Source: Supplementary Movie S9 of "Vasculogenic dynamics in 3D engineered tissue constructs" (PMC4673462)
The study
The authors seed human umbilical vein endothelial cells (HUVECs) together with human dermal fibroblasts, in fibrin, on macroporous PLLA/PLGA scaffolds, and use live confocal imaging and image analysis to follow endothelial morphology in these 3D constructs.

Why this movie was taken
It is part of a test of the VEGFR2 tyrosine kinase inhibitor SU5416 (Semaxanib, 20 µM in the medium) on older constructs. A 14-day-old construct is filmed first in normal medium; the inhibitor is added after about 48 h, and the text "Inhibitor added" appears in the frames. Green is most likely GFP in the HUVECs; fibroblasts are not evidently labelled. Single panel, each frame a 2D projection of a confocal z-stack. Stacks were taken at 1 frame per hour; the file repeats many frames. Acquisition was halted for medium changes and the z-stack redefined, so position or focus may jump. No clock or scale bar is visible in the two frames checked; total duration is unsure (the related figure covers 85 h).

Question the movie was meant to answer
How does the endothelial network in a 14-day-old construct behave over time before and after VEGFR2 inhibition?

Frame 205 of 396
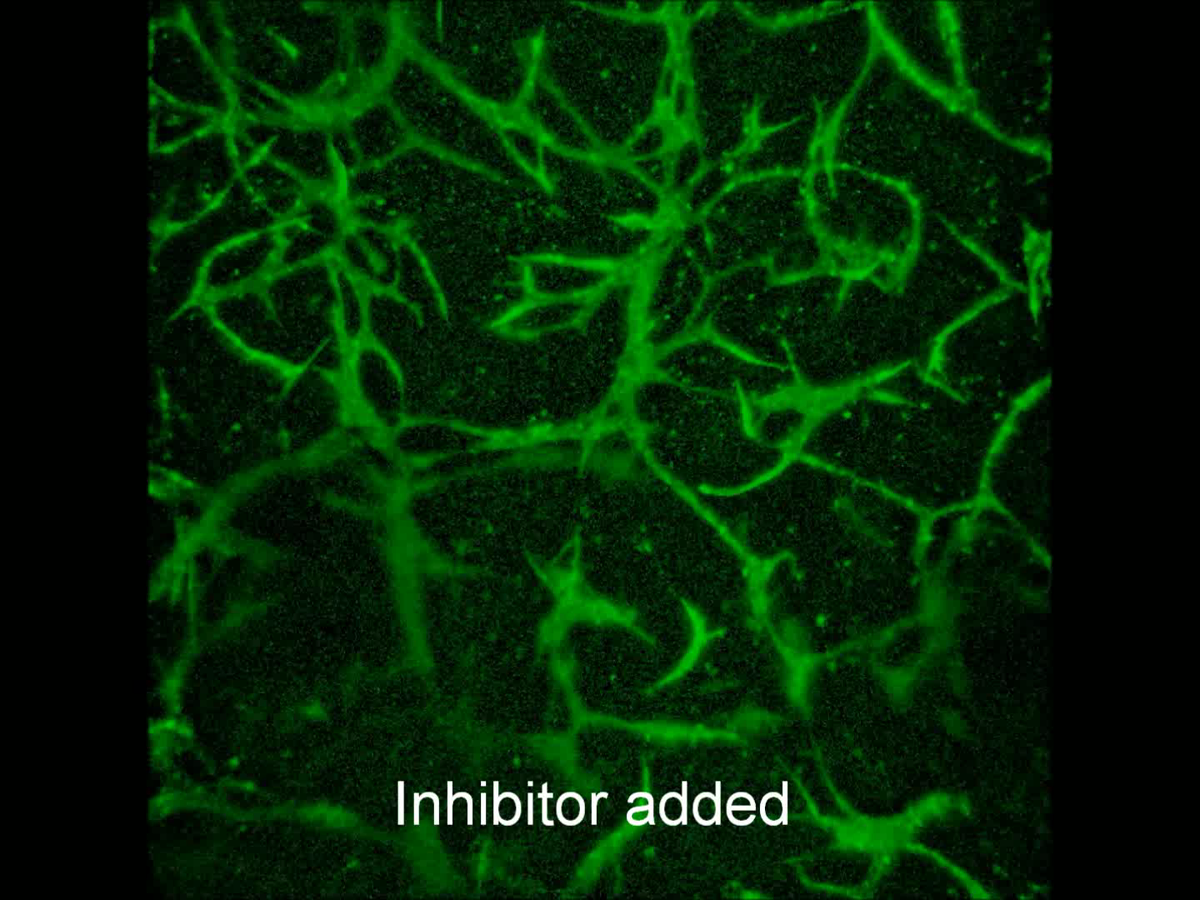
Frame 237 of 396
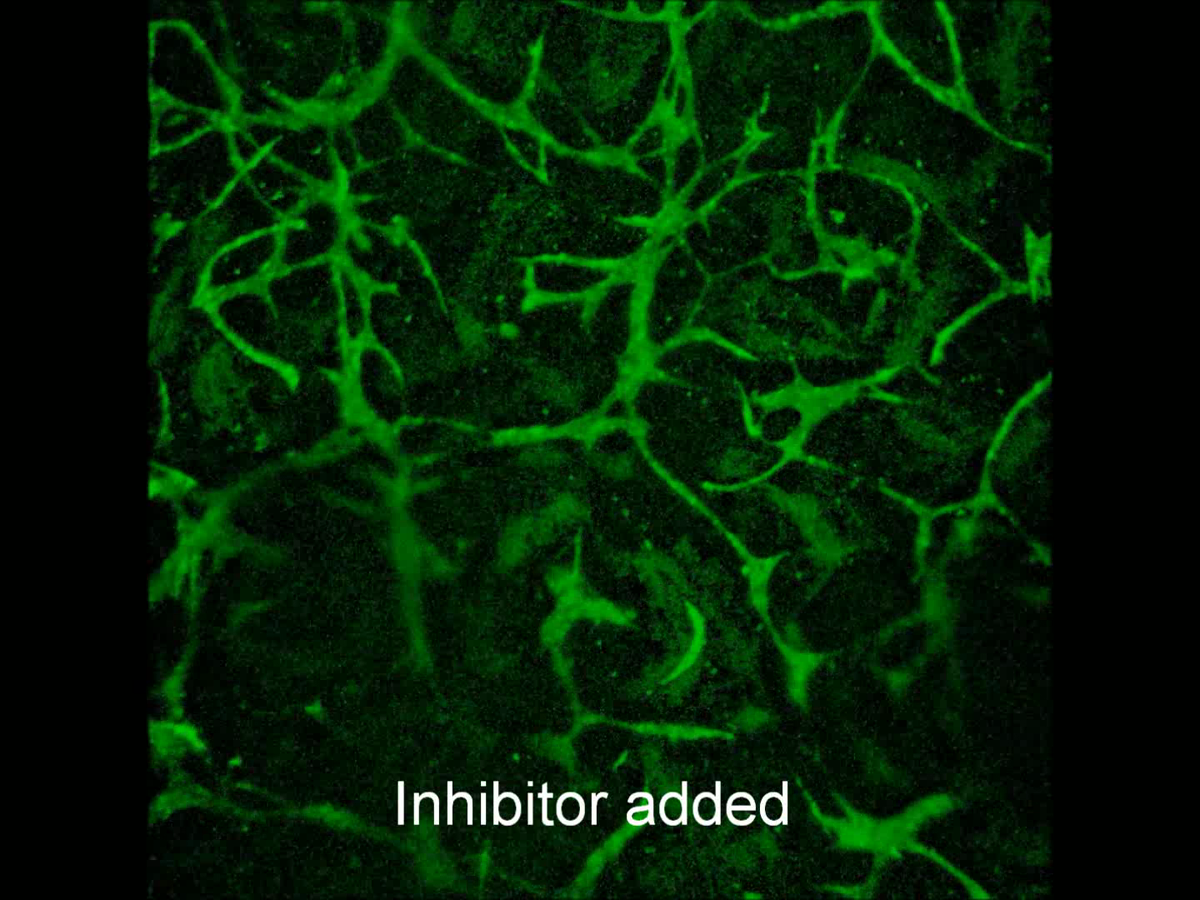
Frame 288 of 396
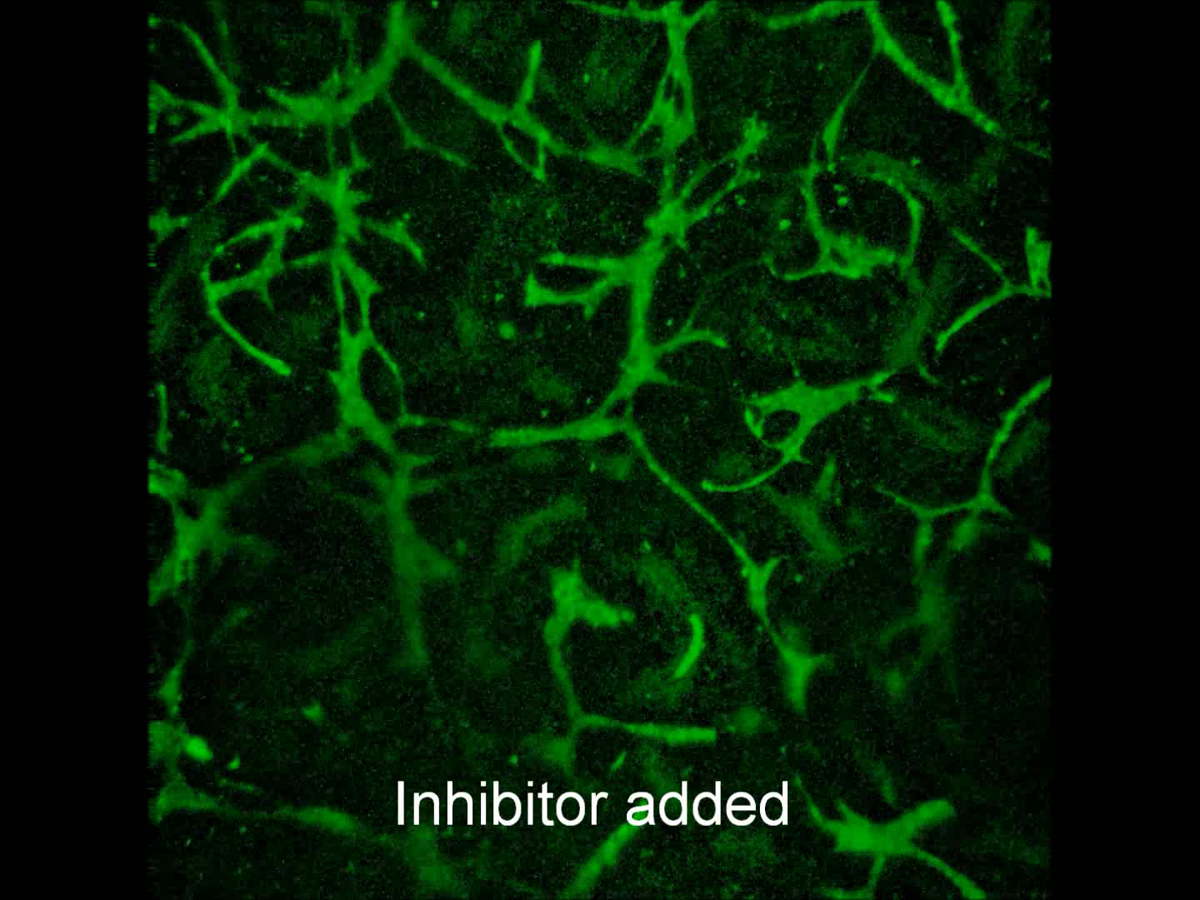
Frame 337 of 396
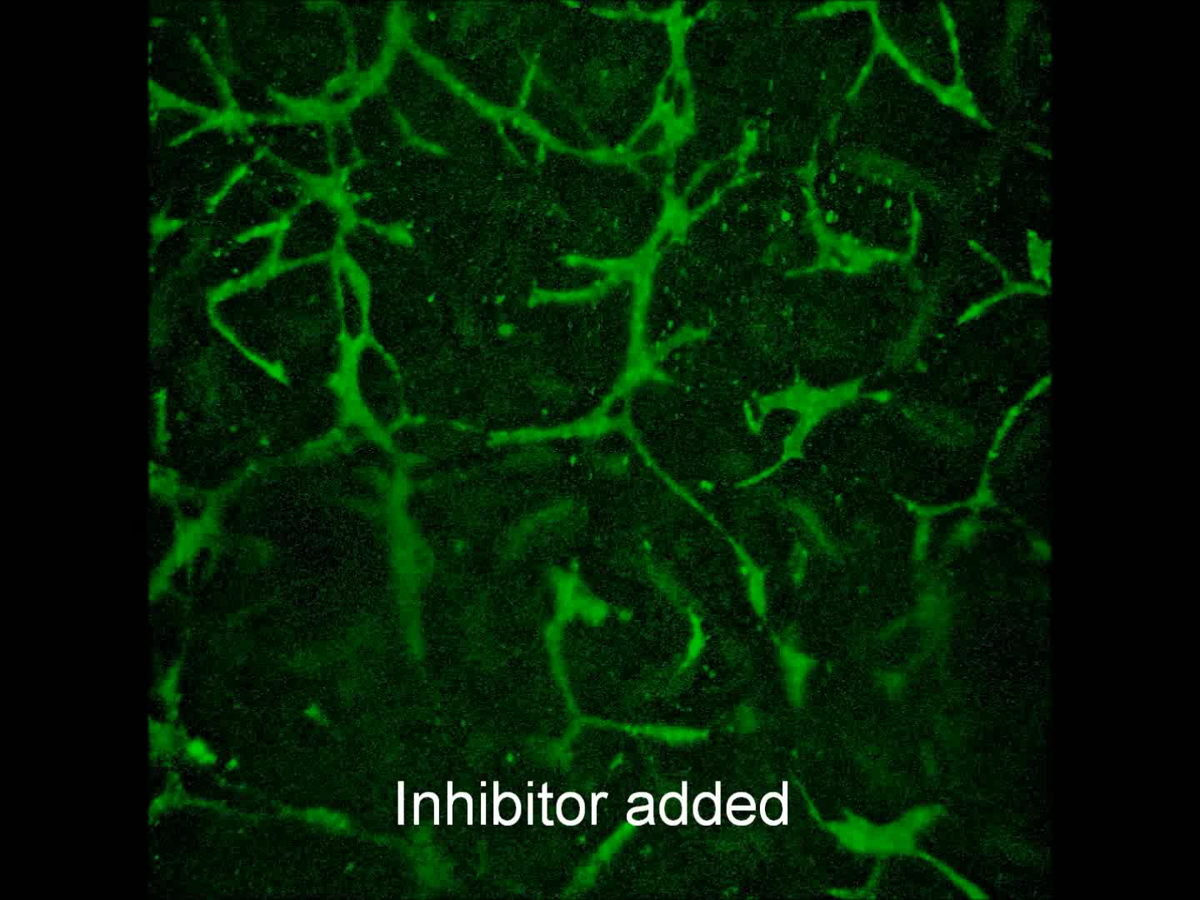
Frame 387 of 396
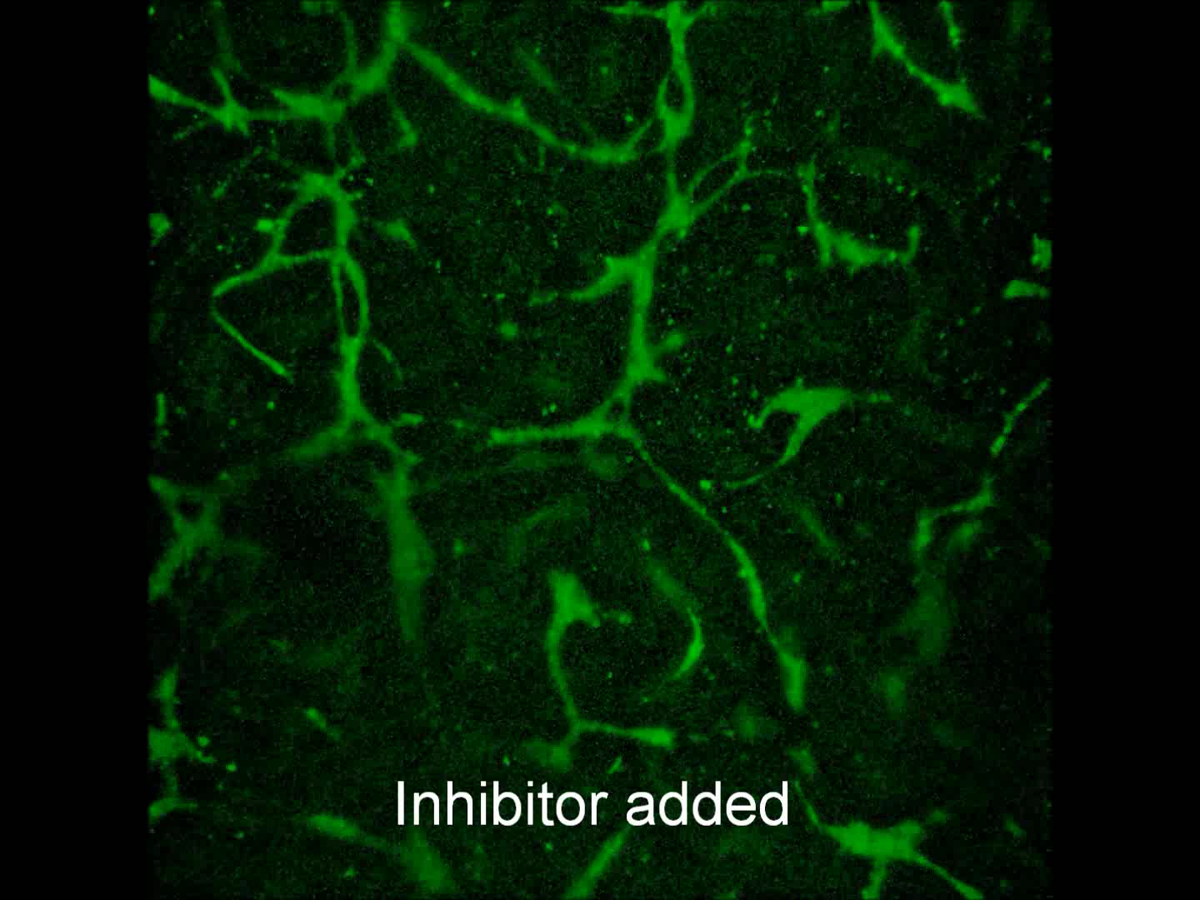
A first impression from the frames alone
Regressing branches leave their tips in place and fail behind them. Seen: the blunt tip of the curved branch stays almost stationary from about frame 237 to 391, although its contact with the trunk has gone and its shaft later snaps at the bend. The tip of the central trunk's lower-left prong is left as a small rounded body by about frame 235. The star-shaped node's lower arm leaves a bright speck where its tip had been. This is not simple tip-first retraction, in which the distal end should travel home. Inference: distal adhesions may outlast the shaft or the cell-cell junctions under VEGFR2 inhibition, so contractility breaks the branch behind an anchored tip. Other branches do shorten from the tip, so this would be one mode among several.

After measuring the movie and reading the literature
A few shrinking branches leave outer ends behind
After a VEGF-receptor blocker was added to one engineered capillary network, 3 of 20 traced branch paths parted behind their outer end and left that end or a rounded piece in place, while about 11 of 20 shortened mainly from the tip; why the outer pieces stayed is untested.

A 14-day endothelial network is filmed for two days in normal medium and then under the VEGFR2 inhibitor SU5416. The first reader noticed that some regressing branches seem to leave their tips behind. After removing repeats and correcting drift, all three named examples hold up, with amendments. They are 3 of 20 hand-traced paths in one field. The cause could not be tested: nothing labels adhesions, junctions, force or death.

The curved branch first pulls its tip back from the trunk within a few hours of the label. From k56 to k89 the tip shifts by only about 5 px net, but with a shortening of about 12 px and return at k81-87, so it is not rigidly fixed. Its bend dims from 96 to 16 between k78 and k89 while the middle of the shaft stays bright, and then only the trunk-side stump retreats, by about 14 px. This is gradual thinning and separation rather than a snap.

The lower-left prong sheds a hooked outer segment at frames 216-224, which rounds up and remains within about 4 px to the end. Earlier it belonged to a loop with a neighbouring spur, so it is a stranded segment rather than a tip. The star-shaped node's arm parts behind an end bulb that has been bright since the start; the bulb stays in place but shrinks by about a third.

About 11 of 20 paths shorten mainly from the tip, though about half of those keep some dim signal beyond the receding edge. The pre-drug period already contains strands that part in mid-span. I noticed no rounded stranded end there, but too little regresses before the drug to claim the mode is drug-specific. The only other inhibitor film shows clusters and cannot test it.

A held outer end and a retreating inner stump fit anchorage with a weakening connection. But a fragment embedded in gel would also stay still, and the outer piece does not recoil. Separate cells parting at a junction, or dying remnants, would look alike. The haze and possible stack reset near frame 207 make the hook's timing least secure; the other two breaks come about 20 and 37 hours later.

The source paper reports sprout regression and pruning and plots network totals without separating the modes. Thinning, disconnection and retraction are established in developmental pruning; in contractility-linked cord dissociation, receptor inhibition reduced the effect. I regard this as a real but modest observation: a new setting for a known kind of disconnection, from three events.

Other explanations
Cell-boundary parting or death leaving remnants (~22%): for, the hook rounds up and the star-arm bulb shrinks by about a third; against, neither breaks up or vanishes over 20-37 h. No death or nuclear marker, so open.
Pre-existing debris (~10%, mainly the star arm): for, compact specks are common (94-113 per image) and the bright spot is present from k0. Unlikely for the hook, seen detaching and rounding; irrelevant to the curved branch.
Focus, z-redefinition or fading (~8%): haze appears at frames 207-212 and overall signal declines. Against: neighbours stay visible, the curved branch splits ~37 h and the star arm ~20 h later, the curved mid-shaft stays bright and its stump moves. The hook separates only 2-4 h after the disturbance, so it is least safe.
Inhibitor-specific mode: not established. Before the label the vertical strand at x~440 and the oblique strand left of the trunk also part mid-span. No stranded rounded end was noticed then, but few branches regressed.

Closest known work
Nearest opened: PMC4401640 (passages): developmental regression in mouse retina and zebrafish by stenosis, disconnection, endothelial retraction and resolution. Same: a connection thins, parts and cells withdraw. Differs: perfused connected segments, no VEGFR2 drug, cells rejoin neighbours, no stranded free end in the passages read. What is left as new: three blind or looped branches in a non-perfused construct leaving stationary outer pieces during VEGFR2 inhibition.
PMC3974837 (opened, passages): contractility-linked dissociation of endothelial cords on Matrigel by CXCL4+VEGF. Same: cords part and retract. Differs, and speaks against an easy transfer: VEGFR/PDGFR inhibition with sunitinib reduced dissociation.
PMC2688382 (opened, passages): HUVEC-vSMC co-culture; under PTK787/ZK cells stay viable and motile but form no stable contacts. Concerns network formation, not regression geometry.
PMC9343954 (opened, passages): real-time lymphatic tube regression in 3D collagen/fibrin after inflammatory mediators; tip- versus shaft-first loss not found in the passages read.
PMC4401649, PMC3795766 and PMC6863948 (abstracts only): zebrafish pruning by rearrangement and detachment; abandoned vessels after angiogenesis inhibition.

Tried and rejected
Registered the 90 distinct images and excluded repeated frames and codec key-frame jumps. Automatic break positions for all paths were not trusted because specks and haze exceed threshold. The minimum-along-path readout in a check failed late because its fixed start point left the branch; replaced by bend brightness in a check. Arc/chord straightening as a tension test was rejected because the detected apex jumped between k68 and k70. In a check low-threshold tip readings near x=160-184 are merges with background, trunk or the crop edge and were ignored. A second apparent gap nearer the star node after k81 was not counted, because the arm still looks faintly continuous in a check. Pre/post rates were not compared statistically: too few events in one field.

